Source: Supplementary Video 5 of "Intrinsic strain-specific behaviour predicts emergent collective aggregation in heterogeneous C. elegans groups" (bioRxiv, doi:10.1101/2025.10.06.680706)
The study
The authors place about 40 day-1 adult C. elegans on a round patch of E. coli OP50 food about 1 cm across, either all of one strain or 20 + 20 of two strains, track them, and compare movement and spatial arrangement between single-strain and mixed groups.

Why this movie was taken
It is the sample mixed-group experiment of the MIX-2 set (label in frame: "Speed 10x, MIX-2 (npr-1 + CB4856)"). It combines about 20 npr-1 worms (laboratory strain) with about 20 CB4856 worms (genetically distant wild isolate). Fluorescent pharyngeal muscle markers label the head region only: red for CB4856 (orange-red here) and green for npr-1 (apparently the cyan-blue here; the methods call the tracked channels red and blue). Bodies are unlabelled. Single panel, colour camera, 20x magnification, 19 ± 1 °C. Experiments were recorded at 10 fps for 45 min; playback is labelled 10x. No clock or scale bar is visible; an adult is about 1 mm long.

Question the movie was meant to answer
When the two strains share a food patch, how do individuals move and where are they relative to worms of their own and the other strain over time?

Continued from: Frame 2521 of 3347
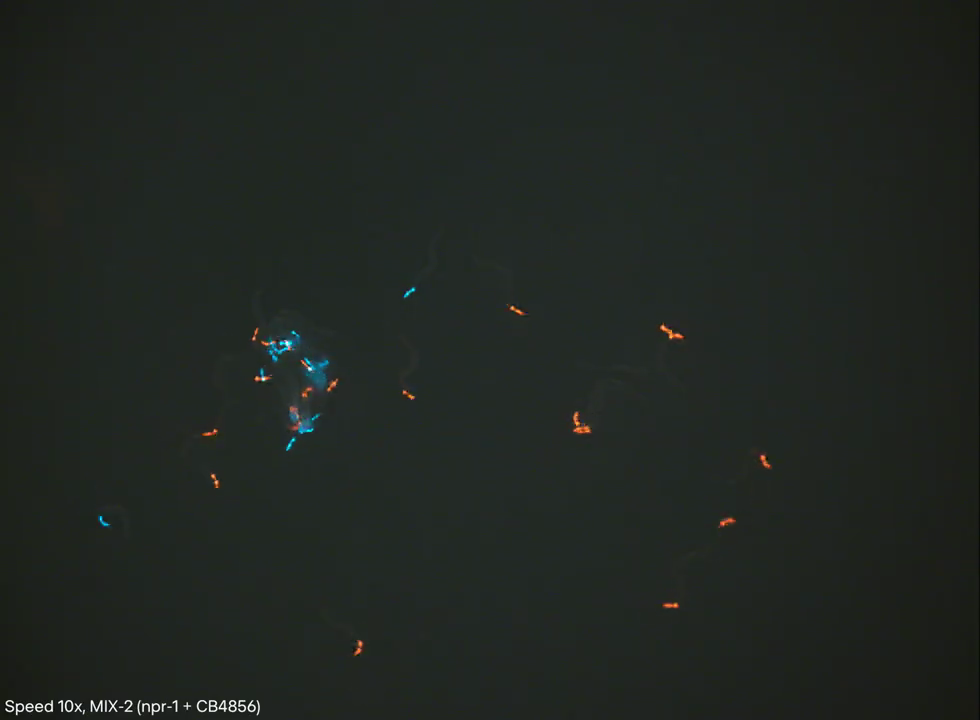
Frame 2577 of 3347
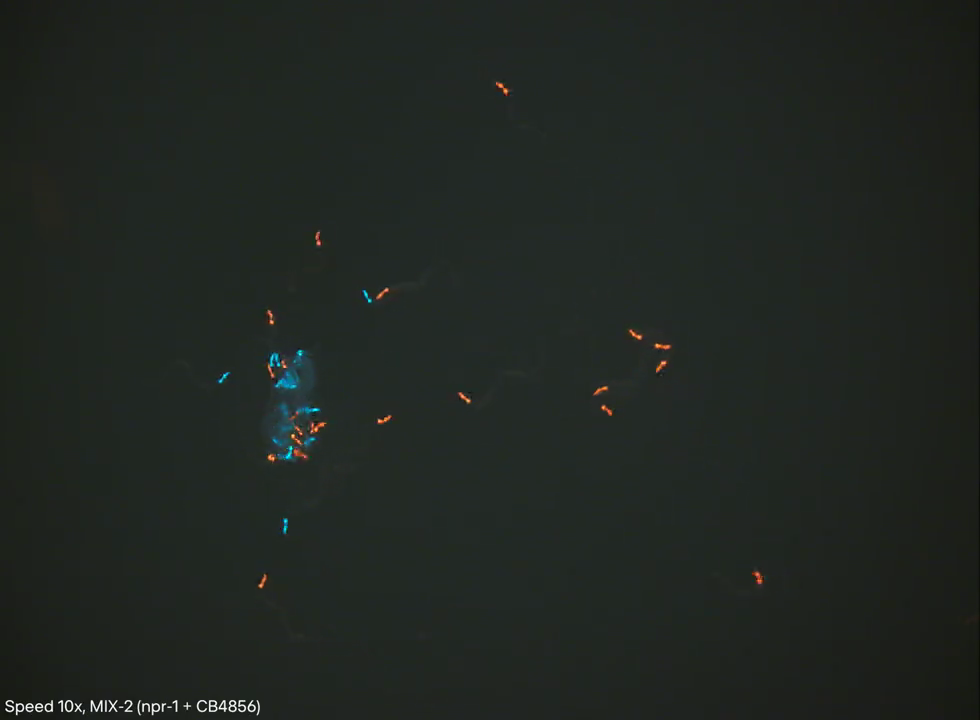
The mixed crowd stays together over about 45 seconds while still exchanging worms, so retention remains dynamic and unequal. It goes from a bent band through a compact patch to an upright column. Blurred npr-1 signal runs through its length, while most of the CB4856 heads still inside end up at the lower end, so the strains share one crowd but are unevenly arranged, as they have been briefly before. npr-1 worms leave too: one head moves off below and another to the left. About thirteen CB4856 and three npr-1 worms are outside at the end, so CB4856 is still probably held less firmly.

On the right, the CB4856 knot loosens into five spread heads, and another appears to leave toward the crowd. My picture of them holding one another overstated its stability.

Above the crowd, a CB4856 worm approaches a slow npr-1 worm, and their heads stay close or side by side for roughly 20 seconds. Mixed-strain contact can thus last, perhaps through slowed crawling, though no group forms.

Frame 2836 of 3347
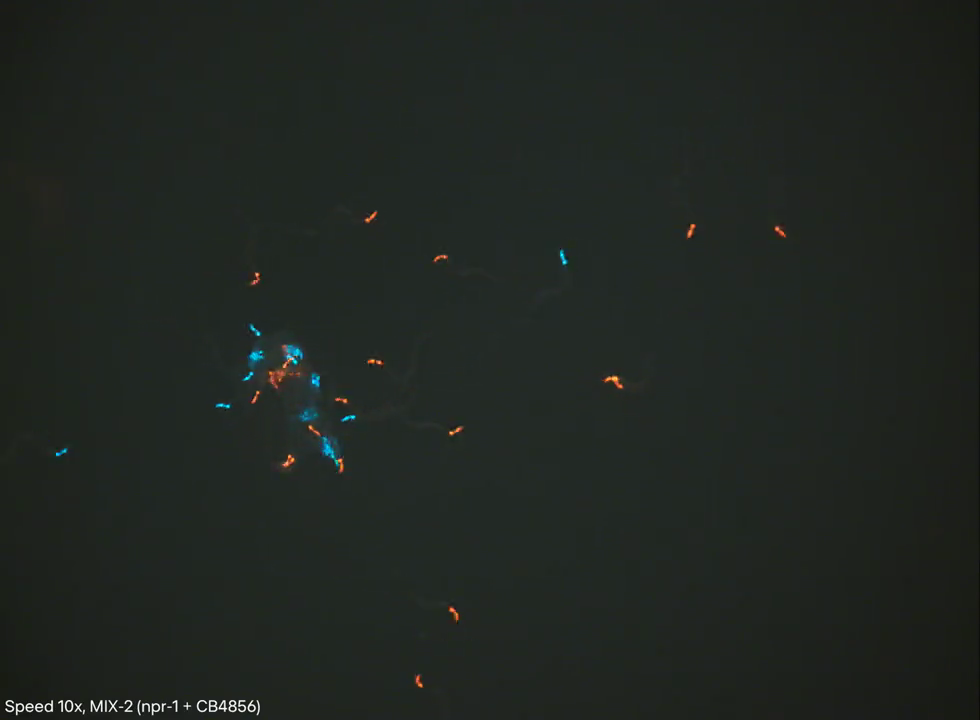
The mixed crowd is loosening, its hold on worms apparently weakening, over about three and a half minutes. It stays a fairly compact, mixed column for the first half, then opens into a broken band and finally a ragged diagonal patch. Worms of both strains file along one path on its right side, some towards it and some away, and by the end a few npr-1 heads lie at or just beyond the rim, where I cannot tell exit from return. Blurred CB4856 signal lies in the middle with npr-1 around it, again arguing against fixed layering. Local grazing or fewer worms drawing down oxygen could explain the loosening, but earlier rings and bands re-tightened, so it may be temporary.

On the right, the CB4856 gathering shrinks from about five heads to one or two, with no crowd replacing it, so any same-strain attraction is too weak to hold a small group for long. npr-1 and CB4856 heads meet at least twice outside the crowd and part. About ten CB4856 roam clear of the crowd against two npr-1, so unequal retention persists, though npr-1 at the margin may narrow it.

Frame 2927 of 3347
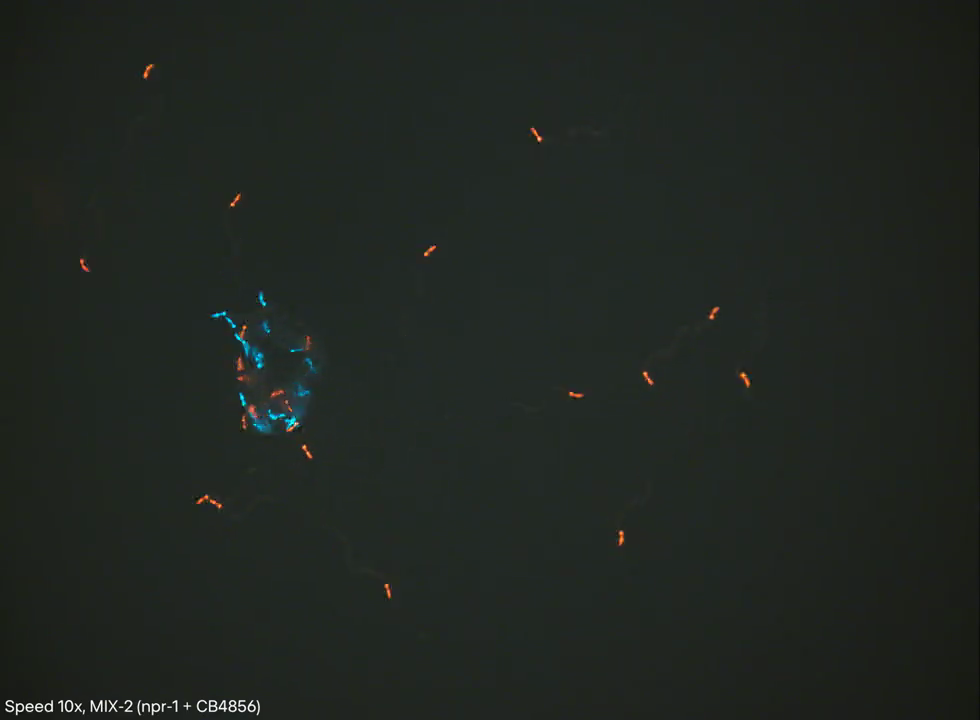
The mixed crowd regains its hold on npr-1 worms over a little more than a minute, so the loosening I described was temporary. Both npr-1 roamers crawl in and reach its edge early. An npr-1 worm then leaves from the lower end alongside several CB4856 worms, stays just outside, and is no longer there by the end. It has most likely turned back, while CB4856 worms remain out below. By the end every npr-1 head I can see lies in or against the crowd, which re-forms as a ring with perhaps eight CB4856 heads still inside, whereas about fourteen CB4856 are outside. The npr-1 worms at the margin were therefore not narrowing the difference, which fits stronger turning back at the edge in npr-1 than in CB4856.

Outside, CB4856 worms pair on the right and at the upper left for roughly half a minute, then separate. Brief same-strain contact still fails to build a group, perhaps because pairs provide too little contact or oxygen depletion.

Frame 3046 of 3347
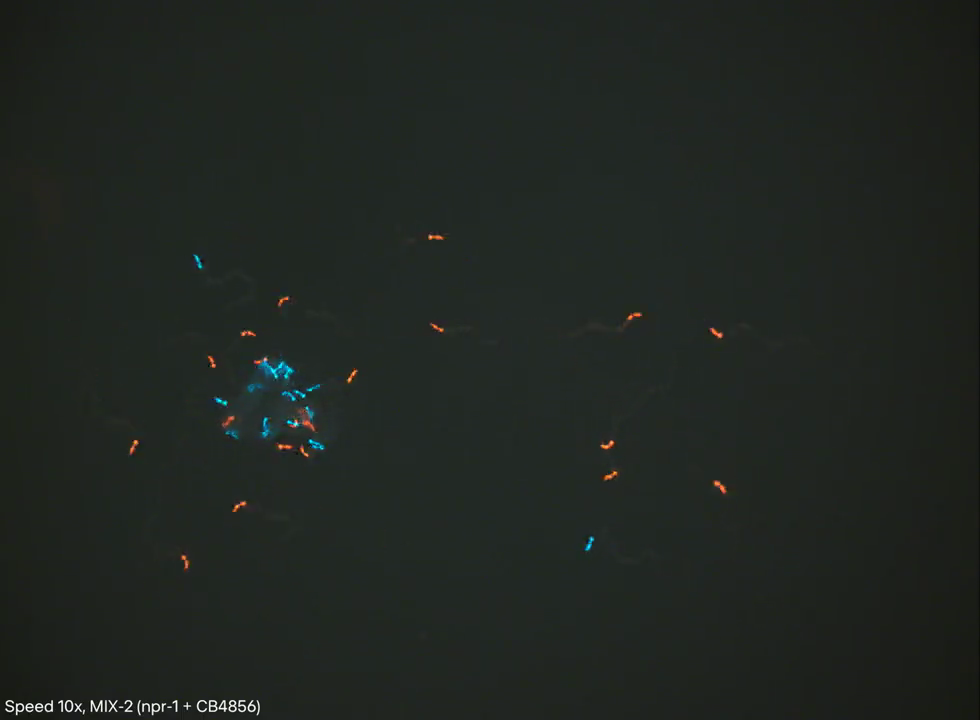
The mixed crowd loosens and closes again over about a minute and a half, so it still holds most npr-1 worms while leaking a few at its edge. It goes from ring to column. Several npr-1 heads then string out along and beyond its upper side, and most are back in a compact patch by the end. One remains outside at the upper left, heading away with its body trailing toward the crowd, so npr-1 turn-back is probable rather than absolute.

A second npr-1 worm appears far to the lower right, well clear of the crowd, and crawls back toward the middle. It probably came from beyond the view, so my earlier outside counts may have missed some npr-1 roamers. Even so, about fourteen CB4856 against two npr-1 are visible outside, which still favours weaker CB4856 retention.

Roaming CB4856 form a trio at the far left and other brief gatherings at the upper right and right, then spread. Several now surround the crowd without visibly joining.

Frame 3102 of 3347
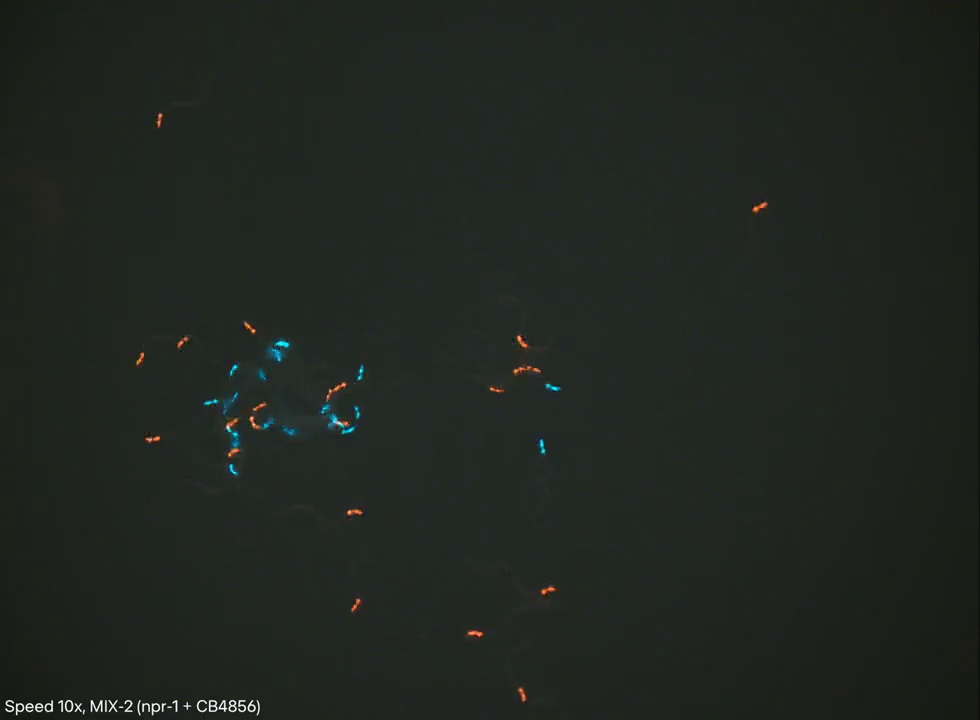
The mixed crowd spreads again over about 45 seconds without falling apart, its worms shifting into lobes still joined by a haze of bodies. By the end one lobe is a left-hand column where npr-1 and CB4856 heads alternate, and another is a right-hand knot that packed tightly and then opened, with heads of both strains curled together. Packing therefore still ignores strain, probably because local contact and depleted oxygen act on both.

The npr-1 worm that had been heading away at the upper left wavers outside, turns toward the crowd and most likely rejoins, which again supports npr-1 turn-back. Another npr-1 worm leaves from the right side and ends beside three CB4856 worms, so leavers can associate across strains. The far npr-1 roamer lingers near a CB4856 head for roughly 15 seconds, parts, and then crawls toward that small gathering. About fourteen CB4856 against two npr-1 remain outside, so unequal retention is unchanged.

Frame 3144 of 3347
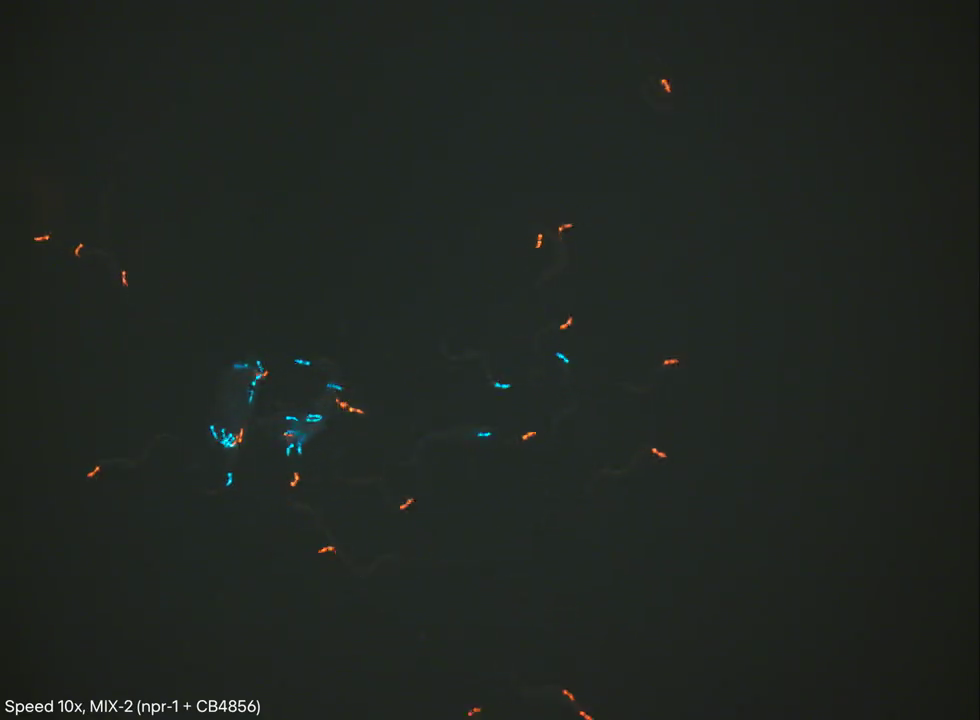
The crowd is dividing into two neighbouring lobes over about half a minute, and npr-1 increasingly dominates both. Left-hand and right-hand lobes first join through an arch of heads, but by the end the body haze between them has thinned. In the left lobe, npr-1 heads fan out at one end with others at the opposite end, so its worms probably lie side by side facing both ways. Only about five or six CB4856 remain in or against the crowd, while about sixteen are outside against three clearly separate npr-1, consistent with weaker CB4856 retention. Earlier two-lobed phases fused again, so this may not be a true split.

Two npr-1 worms extend beyond the lower left rim; one probably re-enters while the other lingers close by, again suggesting turn-back. Another npr-1 crawls away behind a CB4856 worm, so the strains can travel together.

The mixed gathering on the right packs its heads close, then scatters, and CB4856 worms meet briefly at the upper left. Small groups of either composition still fail to hold.

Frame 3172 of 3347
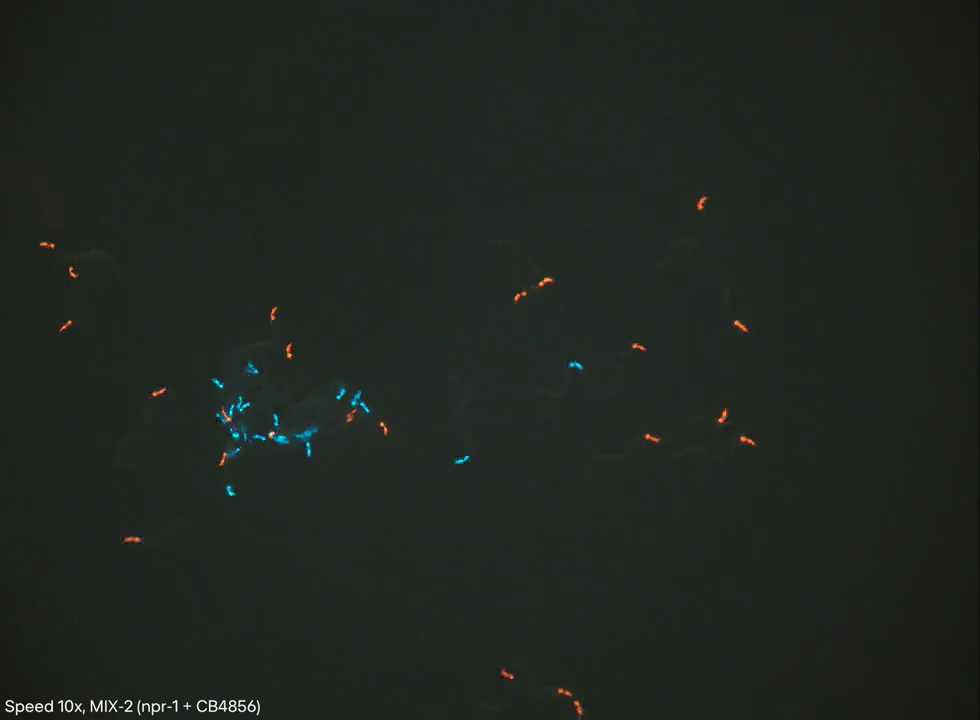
The two lobes reconnect within roughly 25 seconds, so the crowd was dividing only temporarily. Heads, mostly npr-1, fill in along its lower side, bridging the left group to the right one and leaving it open above.

An npr-1 worm that had been leaving behind a CB4856 worm reverses course, crawls straight to the right lobe and meets two CB4856 heads there. It most likely rejoins, the clearest return from about a body length away; turn-back therefore need not happen right at the rim. A second npr-1 worm approaches but then veers downward without entering, and a third stays far off to the right, so return is probabilistic.

Meanwhile two CB4856 worms probably emerge from the upper side and head outward. About eighteen CB4856 are now outside, with only four or five in the crowd, against two clearly separate npr-1 and one lingering just below. That widens the retention difference, probably reflecting unequal oxygen or turn-back responses, while CB4856 outside form only loose pairs and trios.

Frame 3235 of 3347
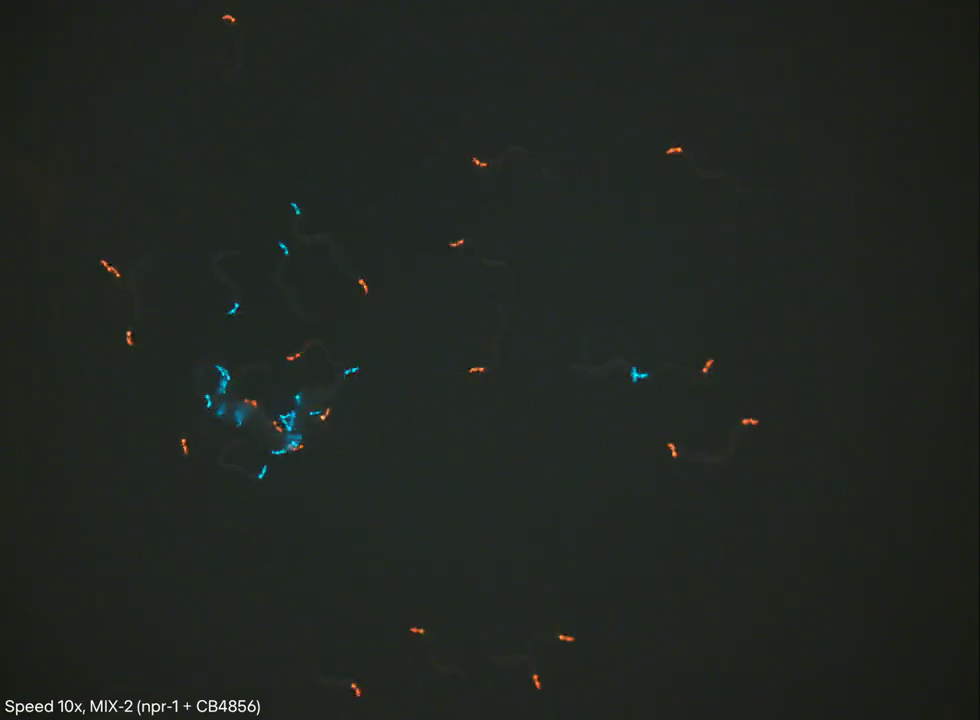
The crowd is now releasing npr-1 as well as CB4856 worms, so its hold is loosening for both strains. Over about 50 seconds its bridged lobes draw into a slanting band, round into a ring and end as two uneven groups. One npr-1 worm leaves the upper side early and moves farther out for about 40 seconds without turning back, and two more npr-1 heads lie out there by the end. Return is therefore weaker than the earlier re-entries suggested; the thinner crowd probably offers leavers less oxygen contrast or contact. Another npr-1 worm still lingers just below.

On the right, the npr-1 worm that had veered away meets the distant roamer. Their heads stay close or crossed for roughly 30 seconds, with CB4856 worms touching in passing. A CB4856 trio at the upper left stays close nearly as long before spreading, so lasting contact occurs within both strains.

About 15 CB4856 against five npr-1 are clearly outside: retention remains unequal, but the gap narrows.

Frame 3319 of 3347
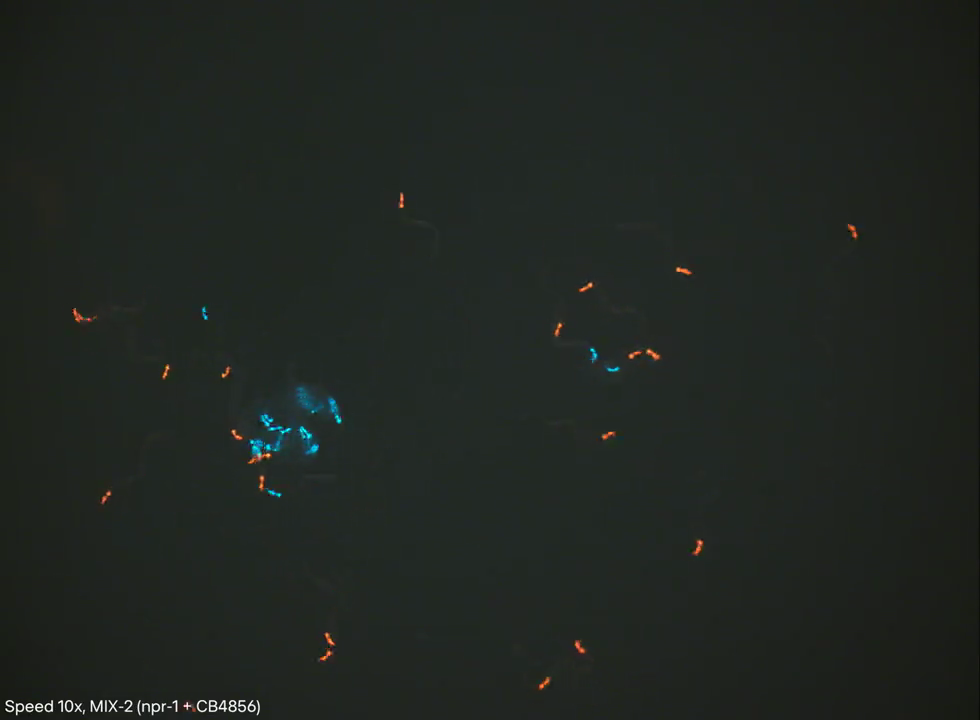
The crowd recaptures most of the npr-1 worms it had been shedding, and the loosening I inferred in the last note proves temporary. Over a little more than a minute its two groups fuse into a band, then a ring, then a compact knot. The npr-1 worms above wander and turn, and most have probably re-entered. A visible npr-1 worm remains at the upper left, and another sits beside a CB4856 head at the lower rim.

CB4856 does not return in proportion: several file toward the crowd's upper left, but only about three heads touch it at the end, against roughly 17 outside. The crowd is now nearly all npr-1, probably through unequal turn-back rather than exclusion.

On the right, the two npr-1 worms stay together, with CB4856 heads overlapping or pressed close for much of the minute, before opening into a loose mixed gathering. Lasting contact therefore crosses strains, perhaps through slowed crawling, without yet producing a crowd.

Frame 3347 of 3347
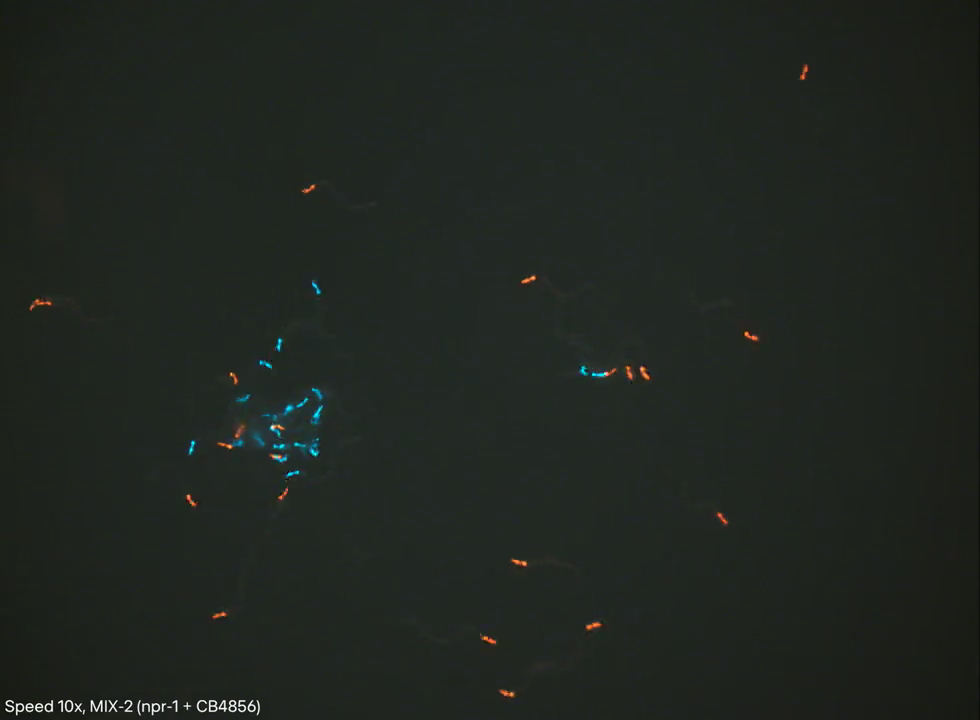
The crowd opens again within about 20 seconds and becomes more mixed, so its nearly all-npr-1 state was brief. From a compact knot it spreads into a looser patch, and CB4856 heads in or against it rise from about three to five or six, more return than my last note implied. About fifteen CB4856 still roam clear of it.

npr-1 worms probe the edge in both directions. The one at the upper left first moves farther out, then heads back toward the crowd; one below crawls away and is probably the head back near the lower rim. Another leaves upward, its body trailing toward the crowd. This fits frequent but fallible turn-back.

On the right, two npr-1 and three CB4856 worms draw their heads into a tight row, again crossing strains. The movie therefore ends with shared association and unequal retention, not exclusion; different oxygen or exit responses remain an untested explanation. The last few frames are identical, so that stillness is not worms stopping.

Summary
Two aggregating strains formed shared crowds that lasted through continual exit and return, not rest. In other work, low NPR-1 activity leaves RMG-linked oxygen sensing strong, and npr-1 worms reverse at cluster edges and slow among neighbours; how much a clump lowers its own oxygen is disputed (PMC6522220). Here contact, a shallow oxygen gradient or both probably did the retaining. Times assume the movie spans 45 minutes. Worms began dispersed (frame 1) and by about 5 minutes formed two mixed clusters. The left-of-centre crowd persisted to the end, cycling through rings, bands and lobes with no lasting strain layering. The lower one lost its CB4856 worms by about 22 minutes, then survived as a small, drifting npr-1 group until about 27. From then on the large crowd held mostly npr-1, while about 10–18 CB4856 roamed outside or formed small groups. npr-1 worms left too, but many probably turned back (frames 2927, 3172). At 45 minutes the crowd was still mixed, with about fifteen CB4856 clear of it.

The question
The strains share crowds, with heads intermixed at frames 400, 1520 and 3102, so neither excludes the other. Their time inside becomes unequal: visible roamers are mostly CB4856 from about 12 minutes (roughly five against one or two npr-1). By 22 minutes about half of visible CB4856 heads are outside, and late on about four fifths, against under a quarter of npr-1 (frames 2332, 2402, 3144, 3347). CB4856 groups recur on the right, about five worms lying together for most of two minutes (frames 2143–2263), but scatter, and npr-1 worms join some, so active preference is unproven. Free npr-1 worms crawl about twice as fast at first, roughly 0.16–0.18 against 0.07–0.08 mm/s in the first 15 minutes. Free CB4856 then speed up to about 0.13 mm/s and the few free npr-1 slow, so the gap is gone by about 30 minutes. Buried heads, worms out of view and a single trial limit the counts.

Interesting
1. CB4856 clump less beside npr-1 than alone. In the sample CB4856-only movie, more than half of heads still sit in tight groups at the end, against about a quarter here, so CB4856 does not simply lose the ability to aggregate. Crowding by npr-1, too few CB4856 to sustain their own groups, or different oxygen tuning through glb-5, exp-1 or other loci could explain it. I am moderately sure of the pattern, unsure of the cause. Exit and return rates could be scored across replicates with swapped markers, CB4856 at 20 worms alone, fixed oxygen and glb-5 introgression lines.

2. The large crowd outlasts small groups and shifts only a little over half a body length between about 20 and 45 minutes. In other work, npr-1 clusters start to travel when local food runs out (PMC6522220), so the near-fixed site argues against rapid depletion, and a critical size may be needed for retention. Moderately sure. Testing could vary worm number while measuring oxygen and bacterial density inside groups.

3. Gatherings on the right keep re-forming within about a body length of one spot, despite changing members. Thicker food or a deposited cue might attract worms there, though chance is possible; I am fairly unsure. Mapping lawn thickness, or removing the worms and adding naive ones, would test whether the site itself attracts.

